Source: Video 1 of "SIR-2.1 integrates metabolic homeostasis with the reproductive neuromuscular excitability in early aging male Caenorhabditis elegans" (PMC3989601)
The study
The authors compare the mating of wild-type C. elegans males with that of males lacking sir-2.1, which encodes an NAD+-dependent histone deacetylase that regulates metabolism, during the first days of adulthood. They use mating tests, direct observation of copulation, drugs, calcium imaging and gene expression measurements.

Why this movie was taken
It is the wild-type control for two companion movies of 2-day-old sir-2.1 mutant males. In this paper "wild type" males carry him-5(e1490), which produces males. According to the methods, males were watched for up to 5 min with paralysed unc-64(e240) hermaphrodites; the caption does not name the partner or give the male's age (the text describes 2-day-old males). The view is a single greyscale panel, apparently transmitted light, with no fluorescent marker mentioned, showing two worms. There is no printed clock or scale bar, and the frame interval is not given.

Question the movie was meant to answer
During copulation by a wild-type male, does sperm move inside the male, where does it go and when, and is any transferred to the hermaphrodite?

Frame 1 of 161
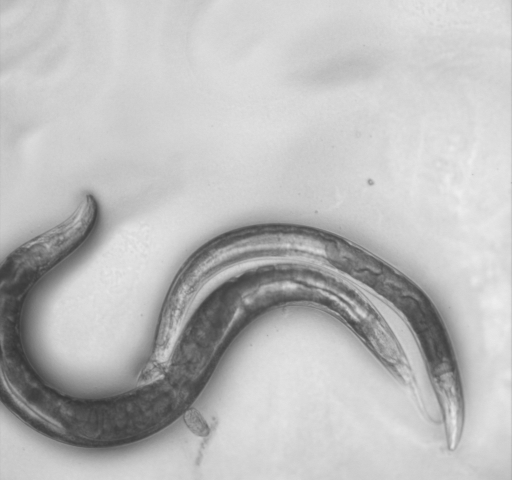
A male *C. elegans* is apparently already at the mating site, with his tail pressed to the midbody of the larger, egg-filled hermaphrodite, where the vulva lies. His body curves along hers, and his head, with its pale pharynx, lies beside her whip-like tail. The contrast comes from tissue density: gut granules make the intestine dark, while much of the male's posterior half is paler, where the gonad should run.

The male has a single gonad arm. In other work, spermatids made in the testis wait in the seminal vesicle behind a valve. Sensory neurons in the tail fan and hook guide him to the vulva, and the spicule muscles then drive two cuticular spicules through it. Insertion normally precedes the opening of the valve and the flow of sperm through the vas deferens and out of the cloaca into the uterus, where activated sperm crawl toward the spermathecae.

This wild-type control asks whether those steps occur in order: release inside the male, transport, then transfer. The tail contact fits vulval location or spicule insertion, but I can't resolve the spicules well enough to tell which. A single frame also cannot show flow, and I see no clear sperm in the hermaphrodite, so this serves as the starting point before any demonstrated transfer.

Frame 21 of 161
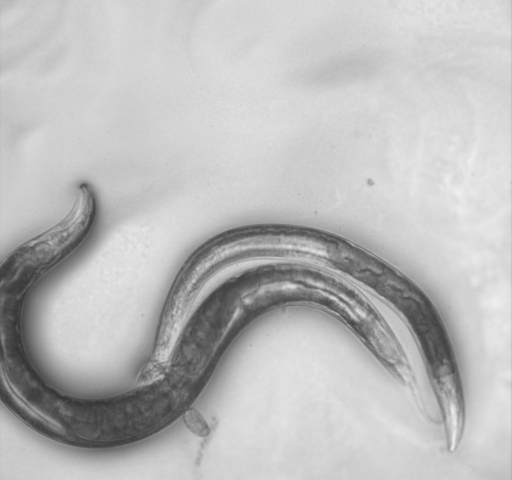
The male begins to push sperm out of storage: granular material passes a narrow notch in his gonad just behind the body bend and enters the duct toward his tail. In the first ten or so frames his posterior body shifts slightly and the notch sharpens; this posture change accounts for part of the altered texture. From about frame 10, with the body steadier, a finely mottled front comes off the notch and advances tailward, and by frame 21 it has covered roughly a fifth of the way to the tail. Skin and gut beside it do not move that way, so body movement or focus cannot explain it.

The notch is probably the valve. In other work, spermatids packed in the seminal vesicle look uniformly grainy (PMC3219595), and the first step of transfer, initiation, is their exit through the valve into the vas deferens about 14 s after spicule insertion (PMC1564418). That order implies his spicules are already in, though I cannot resolve them. The front is still far from his cloaca, and I see nothing entering the hermaphrodite. Her head tip bends slowly, as a partner with weak residual movement would do.

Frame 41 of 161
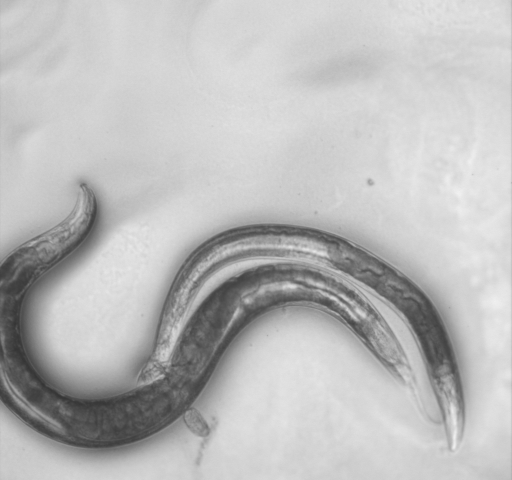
The male drives a compact column of sperm down his vas deferens toward the cloaca. The mottled front that left the presumed valve now advances steadily through the duct between his bend and tail, replacing the smoother, paler texture ahead of it, and by frame 41 it is about halfway to the tail. Neighbouring grains keep their places relative to one another, so the material moves as a packed mass. Skin and gut on the outer side of the duct do not travel with it, which argues against intestinal or body-wall contraction dragging the texture along.

The mass probably consists of spermatids with seminal fluid, pushed from behind by contraction of the gonad, although nothing here reports muscle activity. Behind the notch, grains in the wider vesicle creep more slowly in the same direction, as expected if the store feeds a narrower duct.

Transfer has not begun as far as I can see: the front is short of his tail, and the eggs just inside her vulva are nearly still. The hermaphrodite's head tip shifts briefly and then largely returns, without dislodging him.

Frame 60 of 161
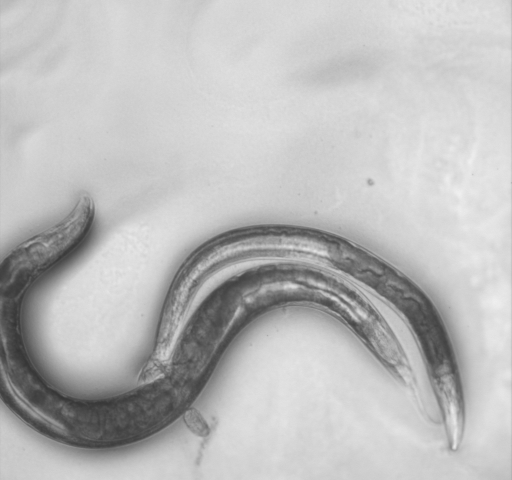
The sperm column nears the end of the male's duct. Its mottled front keeps advancing toward his tail at first at the earlier pace and then about half as fast again, reaching the far end of the vas deferens by about frame 60, some 50 frames after it left the presumed valve. Grains behind it follow the same path from the bend, so the direction of transport is clear: from the vesicle toward the cloaca. The smoother pale band on the side facing the hermaphrodite stays in place as the grains pass beside it, so it is probably duct wall or neighbouring tissue.

Inside the hermaphrodite, the contents of the uterus next to his tail start to shift from about frame 45, more than they did before and more than the uterus farther away. Her body wall there stays still. Spicule or vulval movement, or fluid arriving ahead of the sperm, could do this; I cannot separate them, and I see no sperm inside her yet.

Her head draws back and partly leaves focus in the second half of the interval while the rounded bulb of her pharynx becomes easier to see, so weak head-muscle activity probably tilts or shortens the head.

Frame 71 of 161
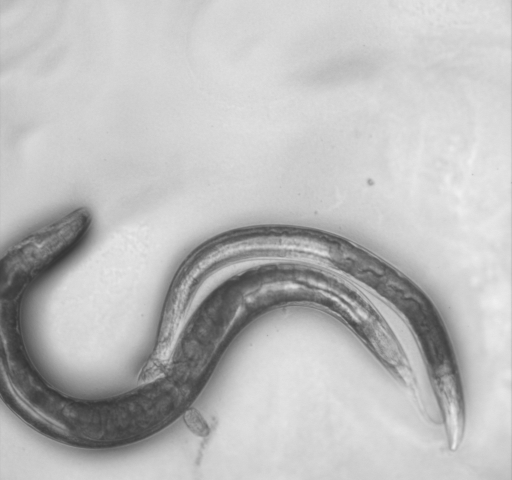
The male's sperm column reaches the cloaca, and flow behind it quickens, so release through the vulva has probably begun. Grains in the vas deferens now move nearly twice as fast as at first, and their paths run right to the base of the tail instead of stopping behind a front. The packed column loosens into streaks of separate grains. A column that meets a closed outlet should pile up and slow; this one speeds up, as expected when the cloaca opens and resistance falls. In other work this step is called release, and males that fail at it collect sperm in the vas deferens (PMC1564418).

The contents of the hermaphrodite's uterus just inside her vulva are rearranging at the same time, more than those farther along. I cannot follow a single grain across the vulva, so release is inferred from the duct and from the timing of this disturbance. His steady contact fits maintained spicule insertion, though the spicules remain unresolved.

Her head straightens, her nose swinging slowly in line with her neck. If she is one of the *unc-64* partners, a syntaxin defect that reduces transmitter release would explain such sluggish movement.

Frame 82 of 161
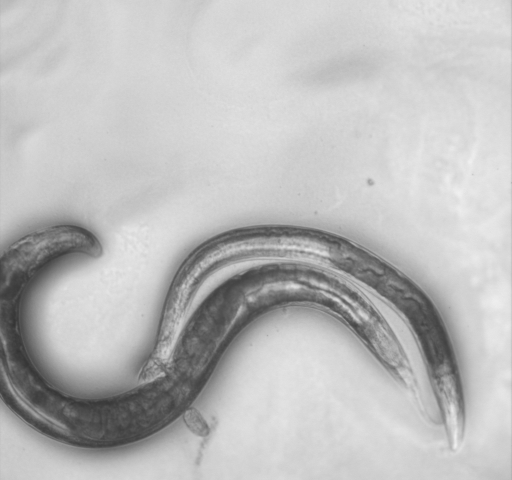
Sperm stream through the male's vas deferens toward the cloaca, now about three to four times as fast as the first column. Individual dark grains, probably spermatids, dash along the duct and vanish at the base of the tail without accumulating there. Outflow must therefore keep up with supply, and since no sperm spill outside the vulva, the likely destination is the hermaphrodite's uterus. In other work this phase is called continued transfer, as sperm keep leaving the seminal vesicle once release has begun (PMC1564418). The vesicle shows the same supply more slowly, its grains creeping tailward in a wider lumen.

Just inside her vulva, the uterine contents keep shifting and a rounded profile beside his tail becomes clearer late in the interval. Entering fluid could push eggs about, although spicule movement or a small focus change could contribute, and I cannot see sperm crossing.

The hermaphrodite curls her head toward the side where the male is attached, presumably ventral, the largest bend coming toward the end. Ventral head muscles are probably shortening as dorsal ones relax. Her neck and midbody wall hardly move, so he is not tugging the head passively.

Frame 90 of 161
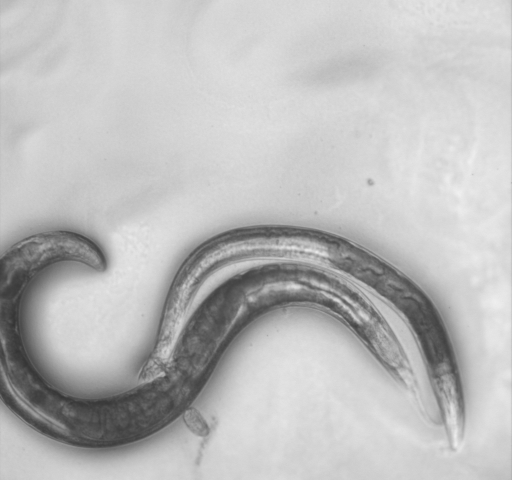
Sperm flow inside the male is now about five times as fast as at the start: single grains cover most of the vas deferens in about ten frames and disappear at the base of the tail. The granular column keeps its width because new grains enter at the presumed valve as fast as others leave, so a full-looking duct is a duct in steady flow, not one holding sperm back.

A first pale patch opens in the hermaphrodite's uterus just inside the male's attachment point, from about frame 85. Its place and timing, during the fast flow and next to the vulva, fit seminal fluid and sperm collecting between the eggs. A local focus change is less likely because her body wall there is still and the distant uterus shows no such patch, but I cannot resolve sperm within it.

She carries her head further toward her presumed ventral side, and the bend spreads along the head from the nose into a smoother arc. Ventral muscles farther back are probably shortening as those nearest the nose ease. His tail stays anchored throughout.

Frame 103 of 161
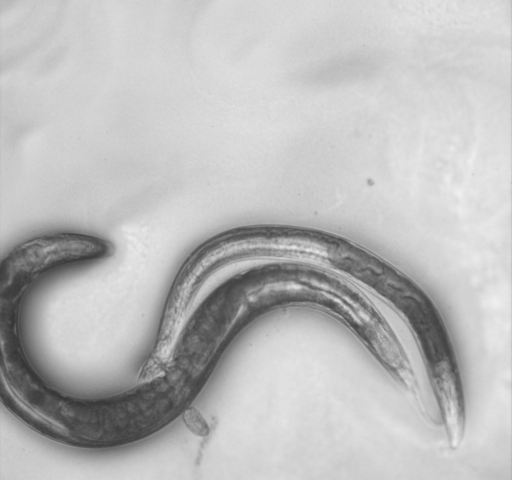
Sperm transfer is in full flow: the male's vas deferens carries grains toward the cloaca more than four times as fast as the first column did, and the pale pocket in the hermaphrodite's uterus widens beside his tail. The coarser dark flecks in his duct are separate grains, probably spermatids, more widely spaced now than in the packed column. None builds up at the tail base, so what leaves him must be going into her.

The pocket brightens steadily through the interval and grows by more than half. The eggs beyond it, on the side away from his tail, begin to edge away from the vulva, as they would if material pushed in between them. That supports filling over a simple focus change, though sperm inside the pocket are too small to resolve here.

The hermaphrodite reverses her head bend: her nose swings outward until the head is nearly straight and its tip blurs, so she is probably also tilting it out of focus. Bends in both directions fit residual muscle activity better than one-way passive recoil.

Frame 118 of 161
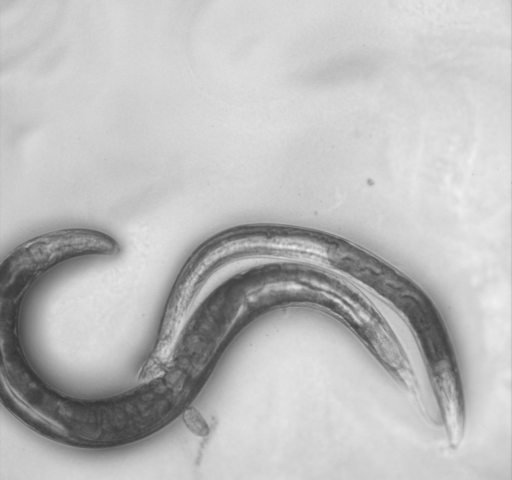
The hermaphrodite's uterus keeps filling just inside the vulva while the male's flow starts to ease. The pale pocket beside his tail nearly doubles in area between about frames 101 and 116 and takes on sharp, angular borders, as fluid and sperm would if they wedged between eggs. The eggs beyond the vulva edge a little farther from it, while both bodies hold still there. Spicule pressure could help to part the eggs, but the pocket grows while grains are seen running down the male's duct to his cloaca, so transfer is the simplest explanation. Single sperm crossing the vulva remain unresolved.

In the vas deferens, grains still run tailward, at about three times the starting speed instead of five. Fewer are seen at once, though the vesicle continues to feed the duct from farther forward. Supply or driving pressure is probably falling.

Her head continues outward briefly, then curls back toward her presumed ventral side, its nose coming into focus. This reversal supports weak alternating head-muscle activity and doesn't disturb his hold.

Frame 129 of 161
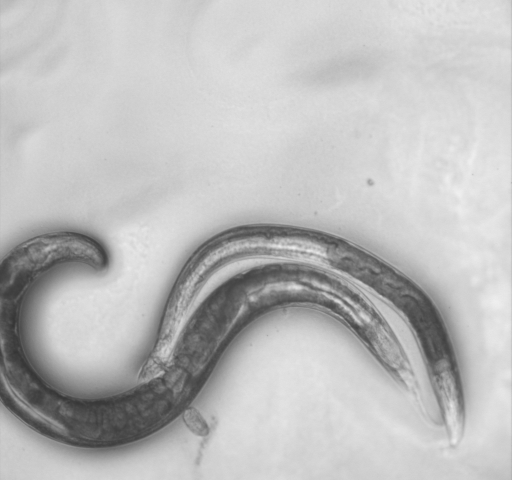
The male keeps delivering sperm, more slowly, and the pale pocket in the hermaphrodite's uterus grows by about another third. It broadens between the eggs just inside the vulva, with body walls on both sides nearly still, so material is probably still entering. The angular outline is probably set by the eggs around it. I cannot see individual sperm in the pocket, where in other work seminal fluid activates male sperm to crawl (PMC3219595).

Grains in the vas deferens still travel toward the cloaca, at roughly two to three times the pace of the first column, and the vesicle behind the presumed valve feeds them at a slower creep. The duct therefore looks unchanged in width although its contents are being replaced. The slowing probably reflects weaker pushing by the gonad or back-pressure from a filling uterus; nothing here separates the two.

The hermaphrodite curls her head steadily into a tight hook toward her presumed ventral side, which fits continued shortening of ventral head muscles, and the male keeps his hold.

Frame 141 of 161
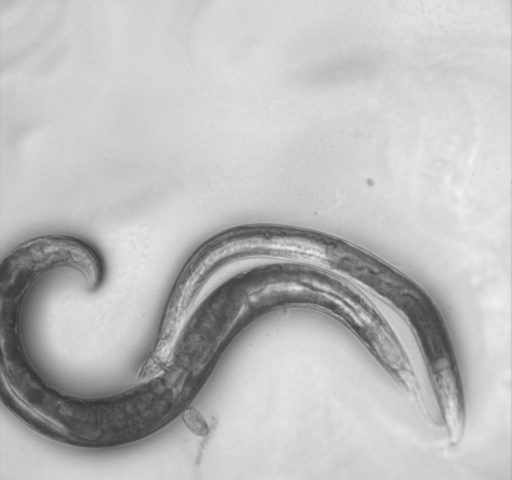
Sperm transfer continues at a reduced rate. In the male's vas deferens, scattered grains still run one after another toward the cloaca, at about twice the pace of the first column; one dark grain can be followed from near the presumed valve through much of the duct. With fewer grains passing at a time, less material is probably leaving him than during the fast phase.

The pale pocket in the hermaphrodite's uterus beside his tail grows only by about a seventh and lengthens, its bright angular profiles drawing out away from the vulva. Slower enlargement alongside slower duct flow is what a filling pocket should do; displaced eggs alone would not be expected to follow the duct in this way. Spread of fluid between eggs would also lengthen it.

The hermaphrodite keeps flexing her head toward her presumed ventral side until her nose points back toward her midbody, so ventral head muscles are probably still shortening against little dorsal opposition. The tissue near the nose becomes clearer, so she is probably rolling slightly into focus. This local bending doesn't disturb the male's hold.

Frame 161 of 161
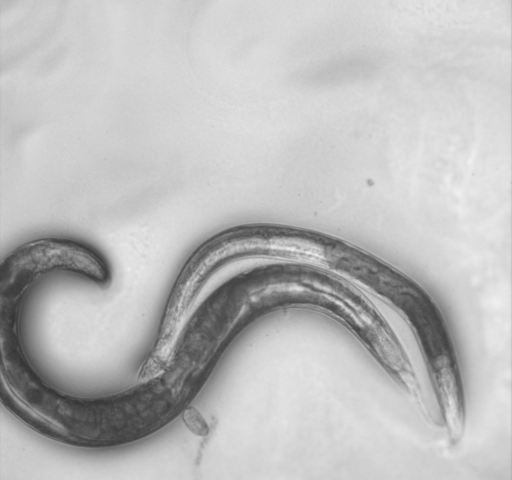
The male ends the movie still transferring sperm, though slowly. Grains in his vas deferens keep moving toward the cloaca at less than twice the pace of the first column and about a third of the fastest. His tail stays at her vulva, so I see no withdrawal; in other work the spicules retract once all the sperm that left the vesicle have been released (PMC1564418).

Farther forward, near his bend, the part of the pale tract nearest the head looks smoother and brighter, with a distinct edge against the duller granular part. This edge has crept tailward, and so have the gonad and gut in front of it, while skin just behind the bend slides slightly the other way. The vesicle is probably shortening as it empties, but a change in his bend could contribute.

The pocket in her uterus grows by only about a tenth, its bright profiles extending deeper, as delivery wanes.

The hermaphrodite relaxes the tight curl of her head: her nose stays hooked through the first half, then swings outward, fastest at the end. Her ventral head muscles are probably releasing, perhaps with weak dorsal contraction.

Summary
The male must hold the vulva, insert his spicules, release spermatids from the seminal vesicle, and move them through the vas deferens and out of the cloaca; this sequence is known from other work (PMC1564418). Times are frame numbers, because the interval is unknown.

His tail stays at the presumed vulva from frame 1 to 161, as expected if the spicules are inserted, though I cannot resolve them. At about frame 10 a granular column, probably spermatids, passes a notch that is probably the valve. It advances as a packed mass, about halfway to the tail by 41 and reaching the end of the duct by about 60. Flow then quickens, to about five times the first speed at 82–90, with separate grains running to the cloaca and none piling up. It slows from about 103 but continues to the end.

Uterine contents at the vulva begin to shift at about 45. A pale pocket opens there from about 85, grows quickly until about 130, and then more slowly, while eggs beyond the vulva edge away from it. The hermaphrodite's head bends slowly toward and away from her presumed ventral side while her midbody wall stays still.

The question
Yes, sperm move inside the male. The path is from the seminal vesicle through the presumed valve and along the vas deferens to the cloaca; the order is exit (about 10), arrival at the tail (about 60), fast streaming (71–103), and decline. Neighbouring skin and gut do not move with the grains, so this is flow and not posture or focus.

Transfer is well supported but indirect. Grains leave the duct without accumulating or spilling, and a pocket opens at the vulva during the fast phase, growing more slowly as flow slows. I could not follow a single sperm across the vulva or resolve sperm in the pocket, and spicule pressure may help to part the eggs. The movie ends before transfer stops, so the amount delivered is not measured.

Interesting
1. Flow speeds up about fivefold once the column reaches the cloaca. Opening of the cloaca may remove resistance, or the gonad may contract harder; I have moderate confidence in the first, because the change follows arrival. Calcium imaging of the gonad and the anal and gubernacular muscles, with sperm tracked in the same male, would test this.

2. The duct looks full throughout although its contents are being replaced, so appearance in single frames cannot tell retention from transfer. I am confident in this. Labelling male sperm with MitoTracker and imaging both animals would measure release, retention and delivery, and allow comparison with *sir-2.1* males.

3. The hermaphrodite's head alternates slowly between bends (inward by frame 90, outward by about 110, inward by 141, relaxing by 161), while sperm enter and the male holds on. I am confident in the movement. Residual transmission to head muscles could explain it if she is *unc-64*, but that cause is a guess. Calcium imaging of dorsal and ventral head muscles, with and without a male, would test whether mating affects them.

